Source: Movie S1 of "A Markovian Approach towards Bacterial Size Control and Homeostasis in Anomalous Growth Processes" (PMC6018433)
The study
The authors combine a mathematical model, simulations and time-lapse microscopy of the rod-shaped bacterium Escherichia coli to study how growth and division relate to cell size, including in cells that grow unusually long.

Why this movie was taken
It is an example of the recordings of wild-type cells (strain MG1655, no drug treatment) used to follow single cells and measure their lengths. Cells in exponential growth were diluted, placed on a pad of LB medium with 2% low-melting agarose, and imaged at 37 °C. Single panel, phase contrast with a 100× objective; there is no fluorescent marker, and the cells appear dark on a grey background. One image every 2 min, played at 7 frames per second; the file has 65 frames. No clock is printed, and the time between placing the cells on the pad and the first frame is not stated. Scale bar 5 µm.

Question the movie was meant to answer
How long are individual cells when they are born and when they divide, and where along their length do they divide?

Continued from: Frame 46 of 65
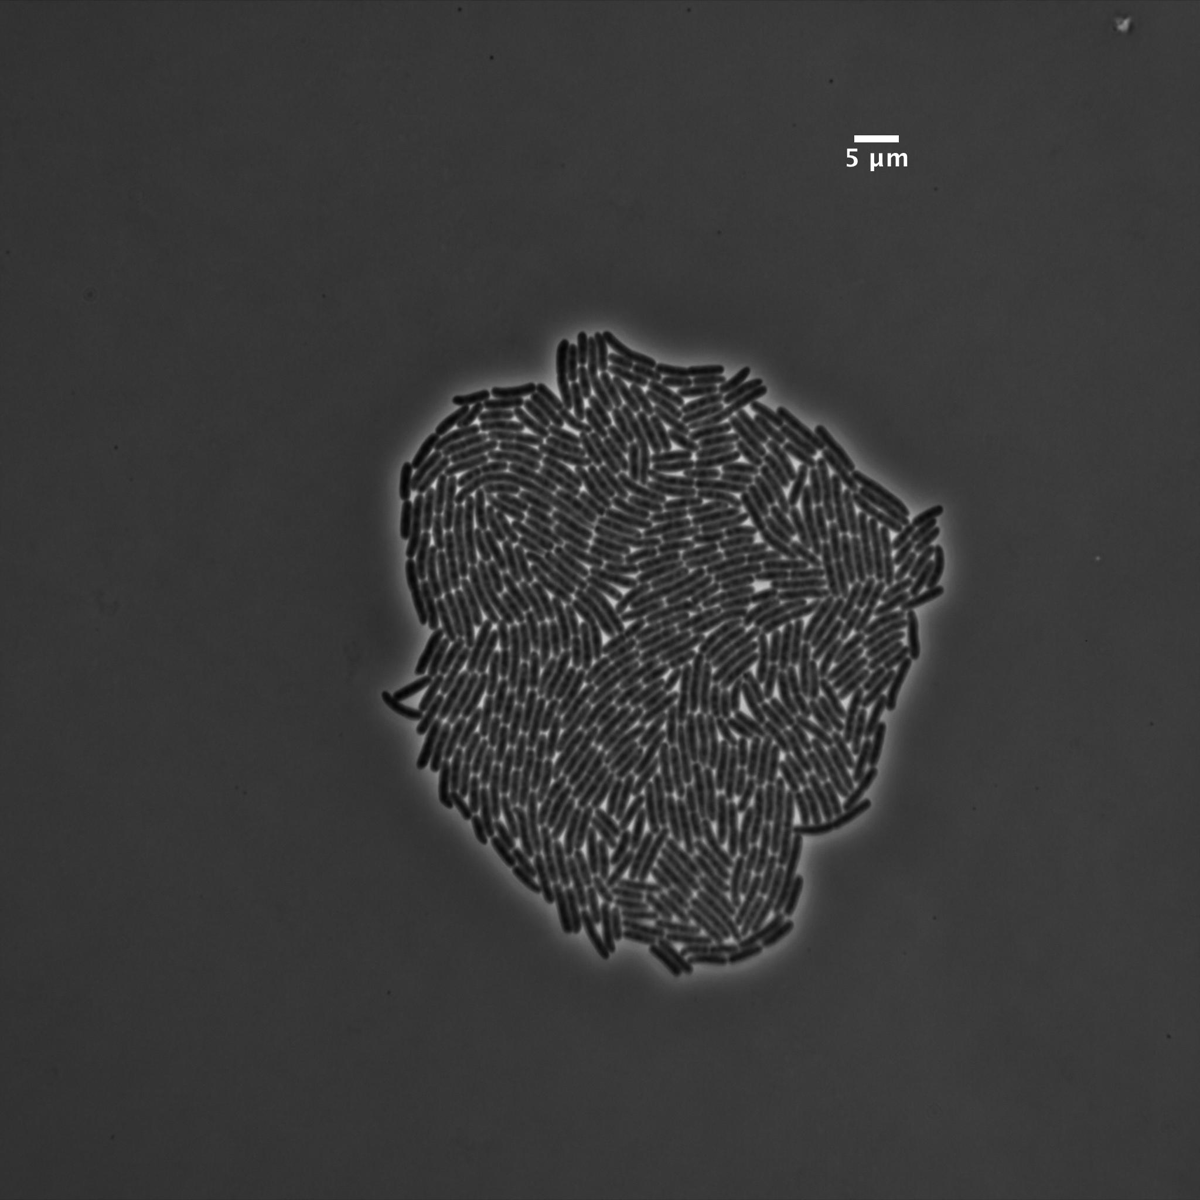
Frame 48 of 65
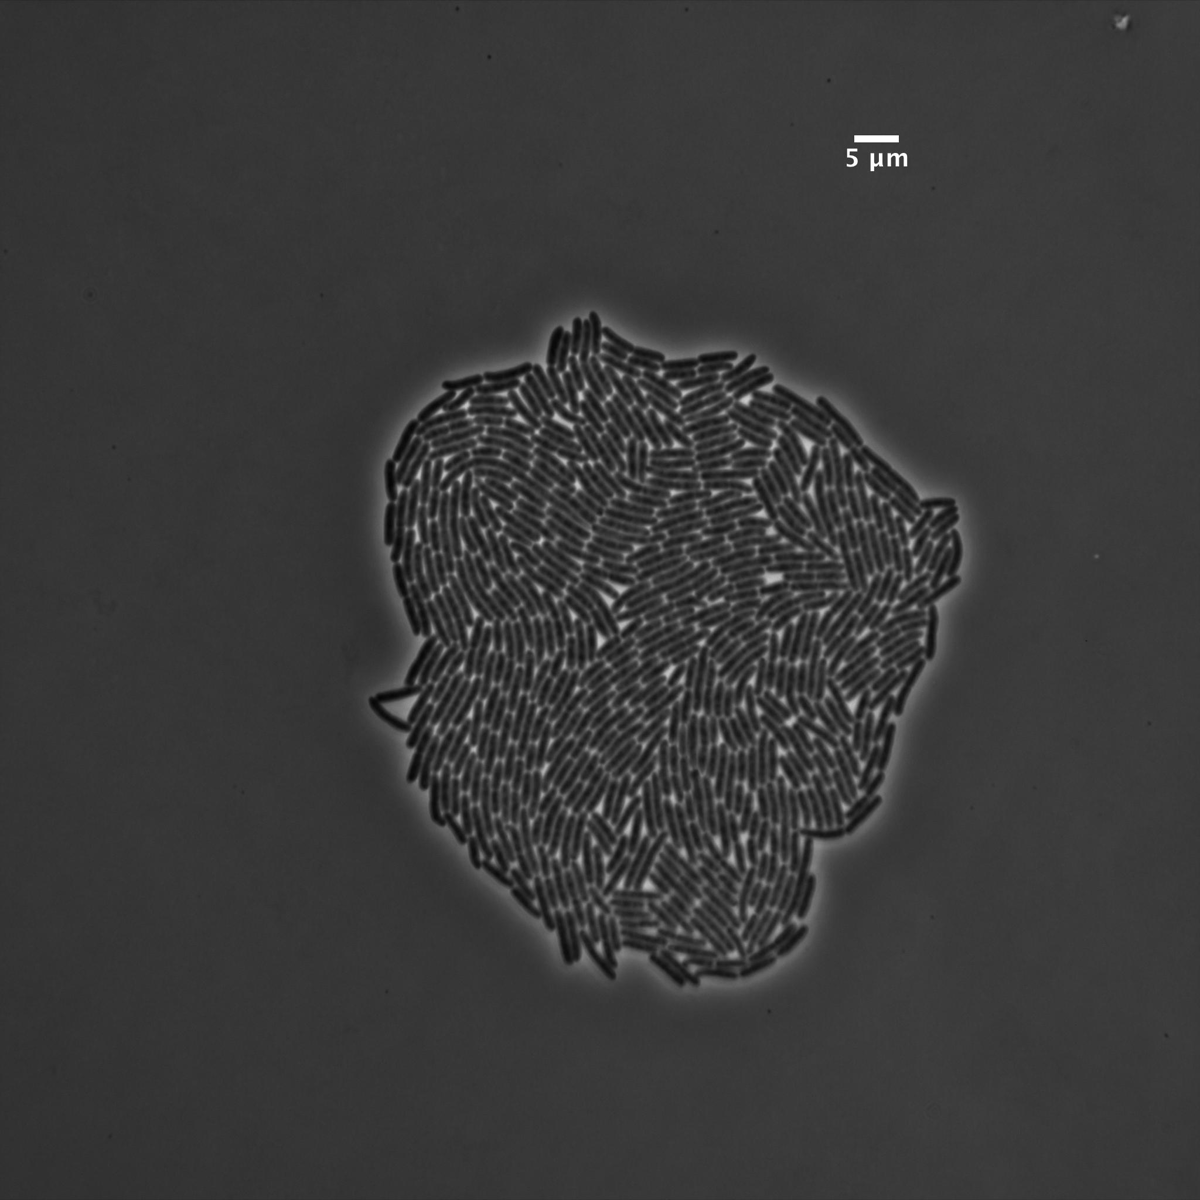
The long rod on the lower right flank now appears to have divided. Its gentle bend sharpens into a kink with a narrow break near the middle, leaving end-to-end cells of roughly 4.5 and 5 µm. This probably resolves the earlier uncertainty: it split at about 9 µm, longer than the nearly 7 µm tip rod but again near mid-cell, so length at division varies more visibly here than its relative position.

The colony body expands by about 5–6% both ways in 4 min, close to a 25 min doubling. At the right-hand lobe, the outermost rod had lain alongside its parallel neighbours; within the last 2 min it pivots by about 25° across their outer poles, so side-by-side contacts slip as well as end-to-end ones. The V-shaped pair lengthens and opens wider, showing that these loose cells still grow.

Rods largely close the triangular gap inside the right half, again mostly in the last 2 min, while the rectangular gap persists. Local growth and orientation thus probably determine which packing defects are squeezed out.

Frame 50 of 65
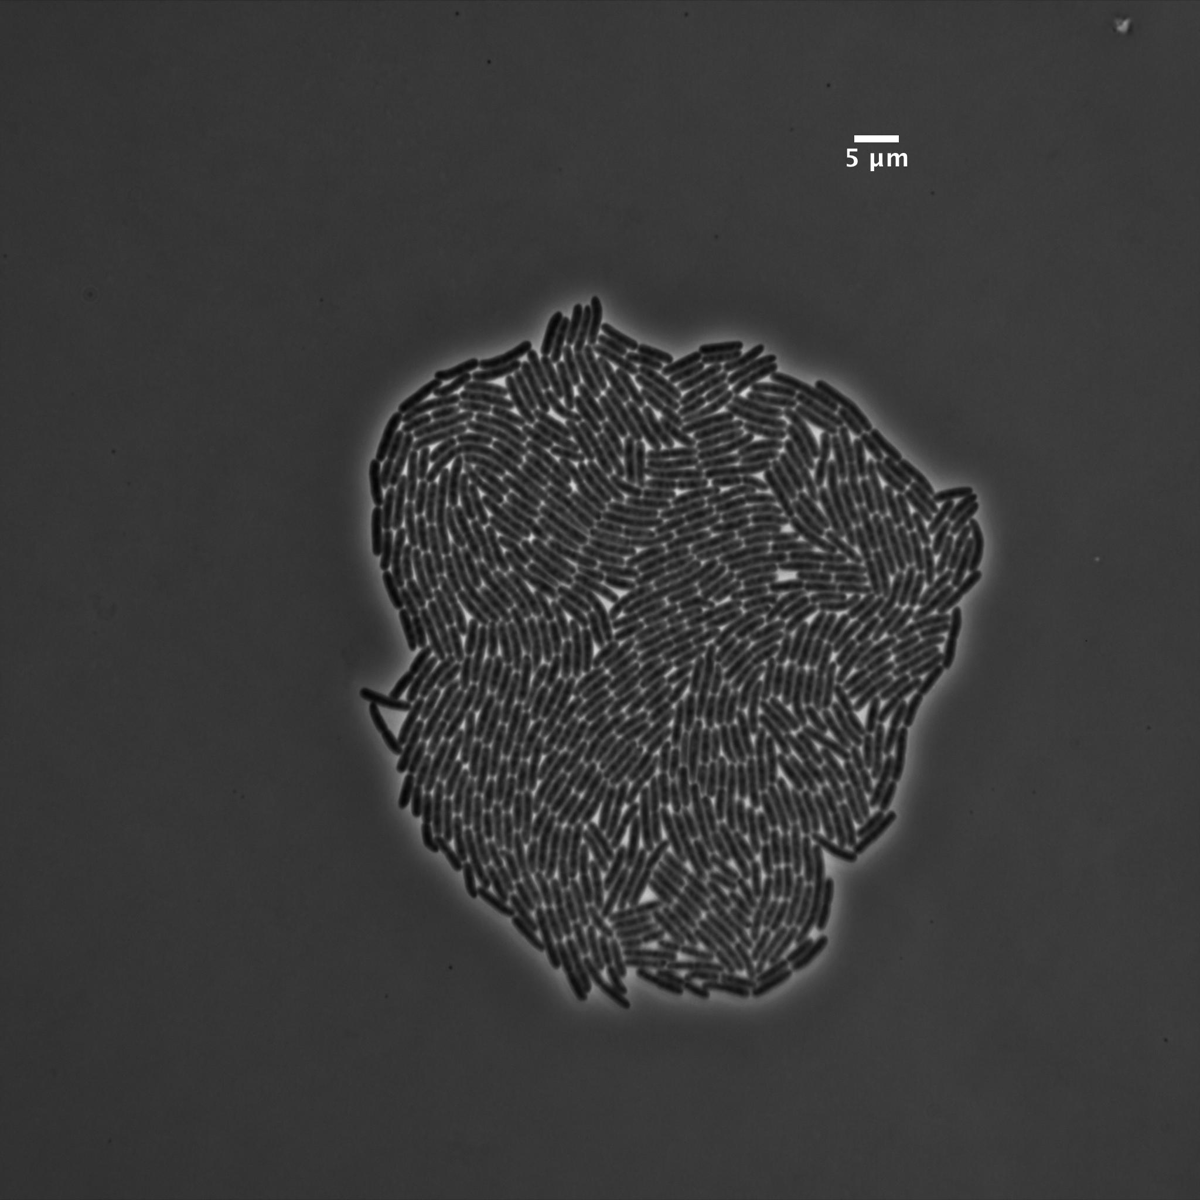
The daughters of the long lower-right rod now move independently, so their division is very probably complete. Over 4 min the shallow kink between them closes from roughly 140° to nearer 105°, the inner cell tilting outward and the other still projecting from the margin. Each half remains about 5–6 µm, supporting division near mid-cell. New poles thus act again as a hinge that growth pressure can fold.

The colony expands by about 5–6% both ways, the same pace as in the previous 4 min, so crowding has not visibly slowed it and nothing here suggests that nutrients are running short. On the left, the V-shaped pair loses its tip-to-tip contact: the upper rod swings by roughly 30° and its outer pole slides past its partner's. They were therefore probably only touching, not joined.

At the lower edge, jutting rods flatten along the margin and narrow the notch beside the tip. A small central gap largely closes, while the rectangular one persists and a smaller gap above it enlarges. No filaments or second layer appear.

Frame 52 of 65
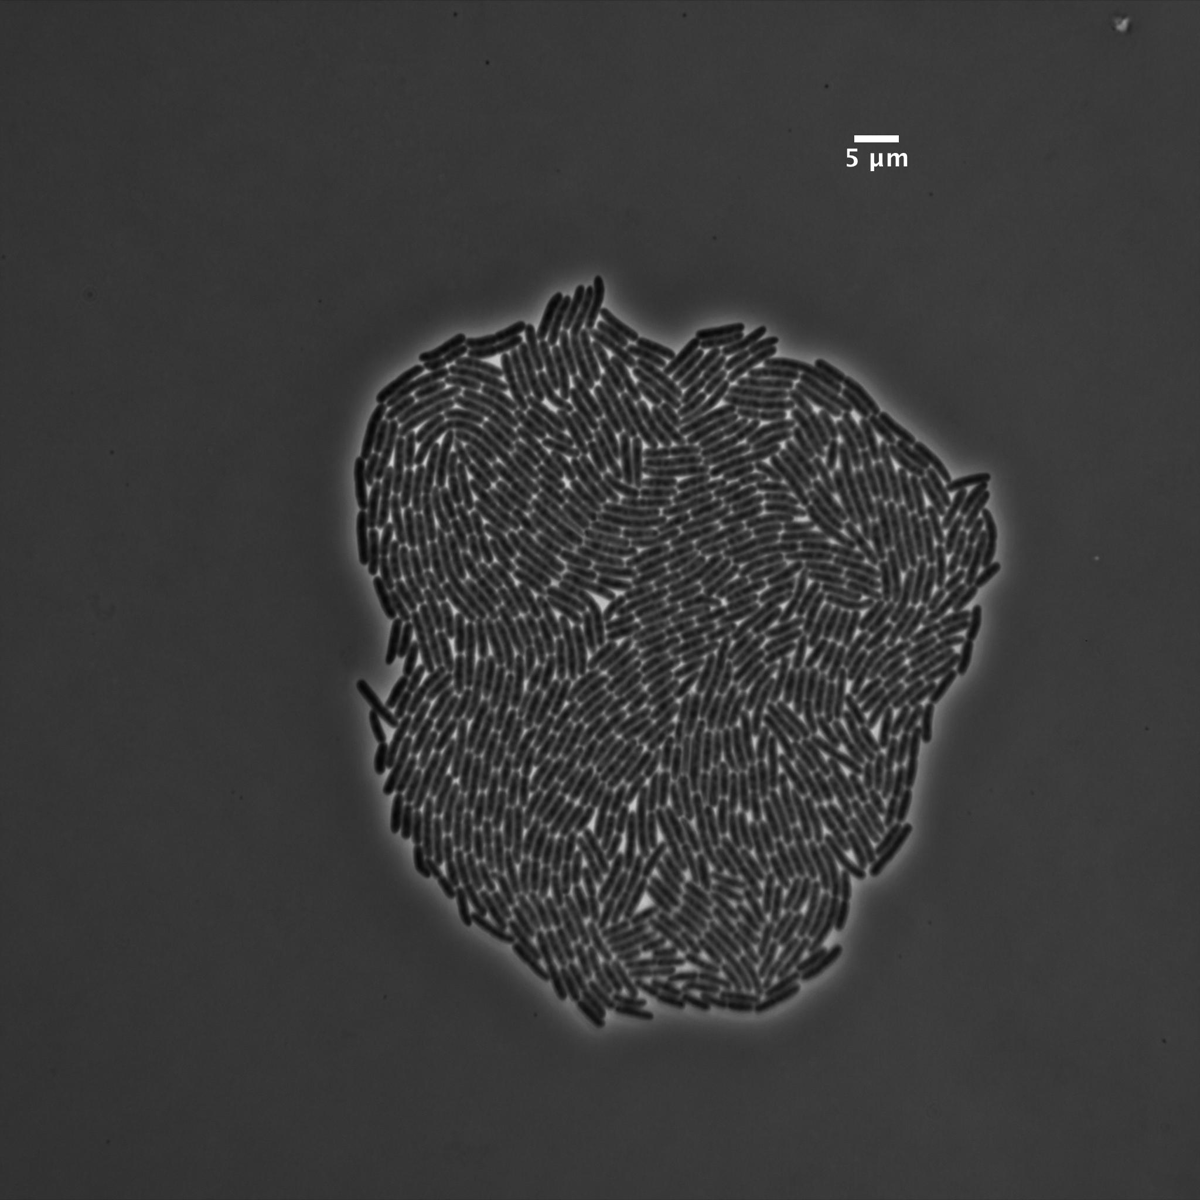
Growth pressure finally closes the long-lived rectangular gap in the right half. It is visibly smaller after 2 min and gone after 4, as surrounding rods slide into a continuous patch, and the small gap above it shrinks to a sliver. Brief openings nearby come and go, so cells probably shift past one another as they fill the space. This long-lasting defect was therefore also a packing void. Gaps near the colony centre and the lower tip persist, again where patches meet.

The V-shaped pair on the left folds shut: the upper rod swings to a steeper angle and the lower one flattens against the margin. The lower rod, roughly 6–6.5 µm, narrows at its middle and separates into two halves of about 3.5 µm, a mid-cell division.

The lower-right inner daughter turns further and is absorbed as the margin fills its notch, while its sister stays at the edge. A tip rod also folds flat. The colony's area again grows by about 12% in 4 min, a doubling near 24 min, so there is no sign of slowing.

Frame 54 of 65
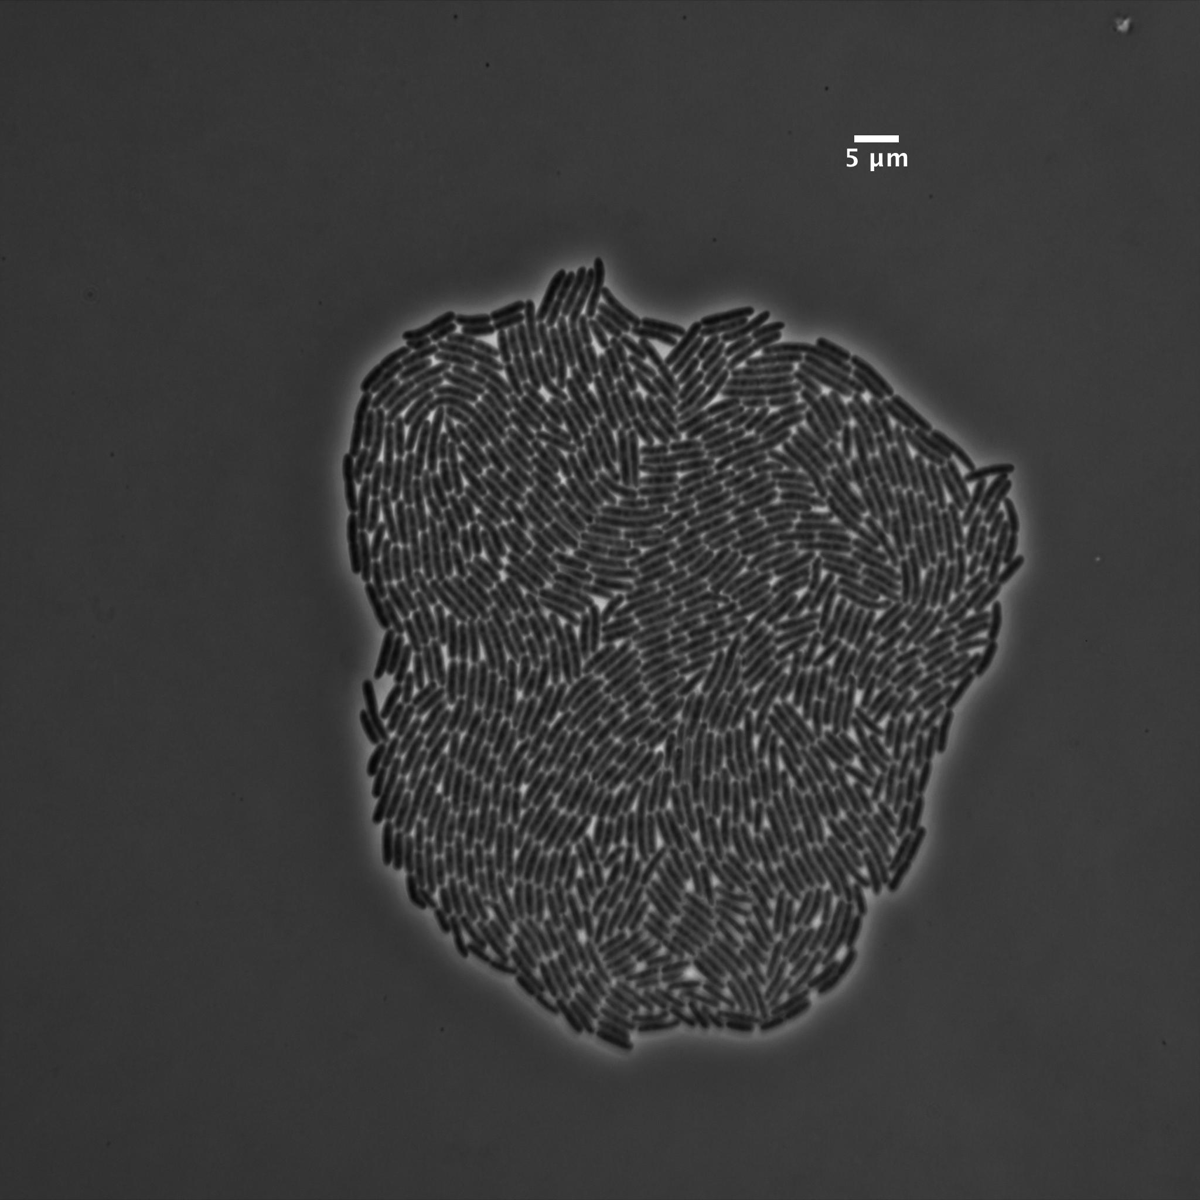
The colony is still growing at an undiminished pace, and growth pressure is sealing the left-hand notch. Its area grows by about 12% in 4 min, a doubling close to 24 min. The steep upper rod beside the notch swings almost parallel to the margin, mostly in the first 2 min, turning the open notch into a narrow slot.

Single cells keep dividing near the middle. On the upper left, a curved margin cell of about 6.5 µm develops a clear break and kink, leaving two similar halves of about 3.3 µm. The lower-right edge cell, the outer daughter, lengthens from roughly 6.5 to 7.5 µm, about as expected at this growth rate, and begins to show a faint gap at its middle.

Near the lower tip, rods close a triangular gap, but a rod bridging the upper notch encloses a new one, mainly in the last 2 min. The central gap persists. No filaments or second layer appear.

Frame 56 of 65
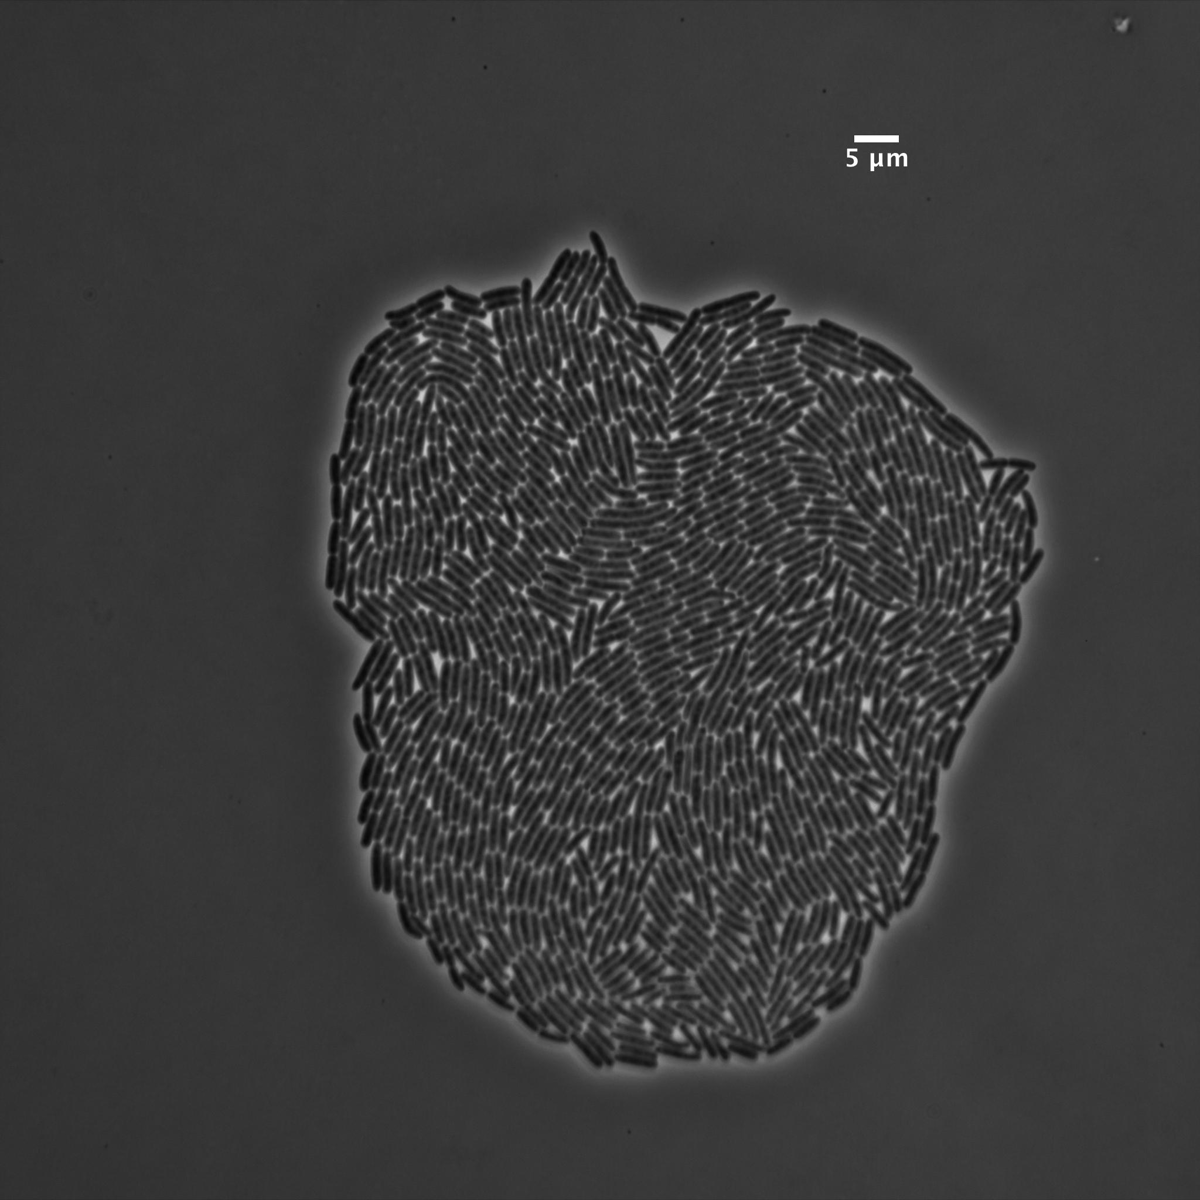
Growth pressure closes the central packing gap that had persisted through several earlier intervals. The gap is already smaller after 2 min and only a sliver after 4, as neighbouring patches press together. The triangular gap above the lower margin closes on the same schedule, so even long-lived openings still behave as voids between misaligned patches.

The left-hand slot seals mostly in the first 2 min, when its two edge rods come together. The margin chain just above then rotates from steep, along the margin, to about 40–45°, so that its upper pole begins to stick out, probably because both flanks keep expanding toward the notch. At the lower tip, interior cells push the recessed margin nearly level with the protruding cells. The bridged upper gap stays open, and at the top of the tuft the outermost rod swings from upright to leaning the other way, mainly in the last 2 min.

The colony expands by about 5–6% both ways, near a 24–25 min doubling. The lower-right edge cell reaches about 8.5 µm and shows a break at its middle, so it is probably dividing about 18 min after its own birth at the previous split.

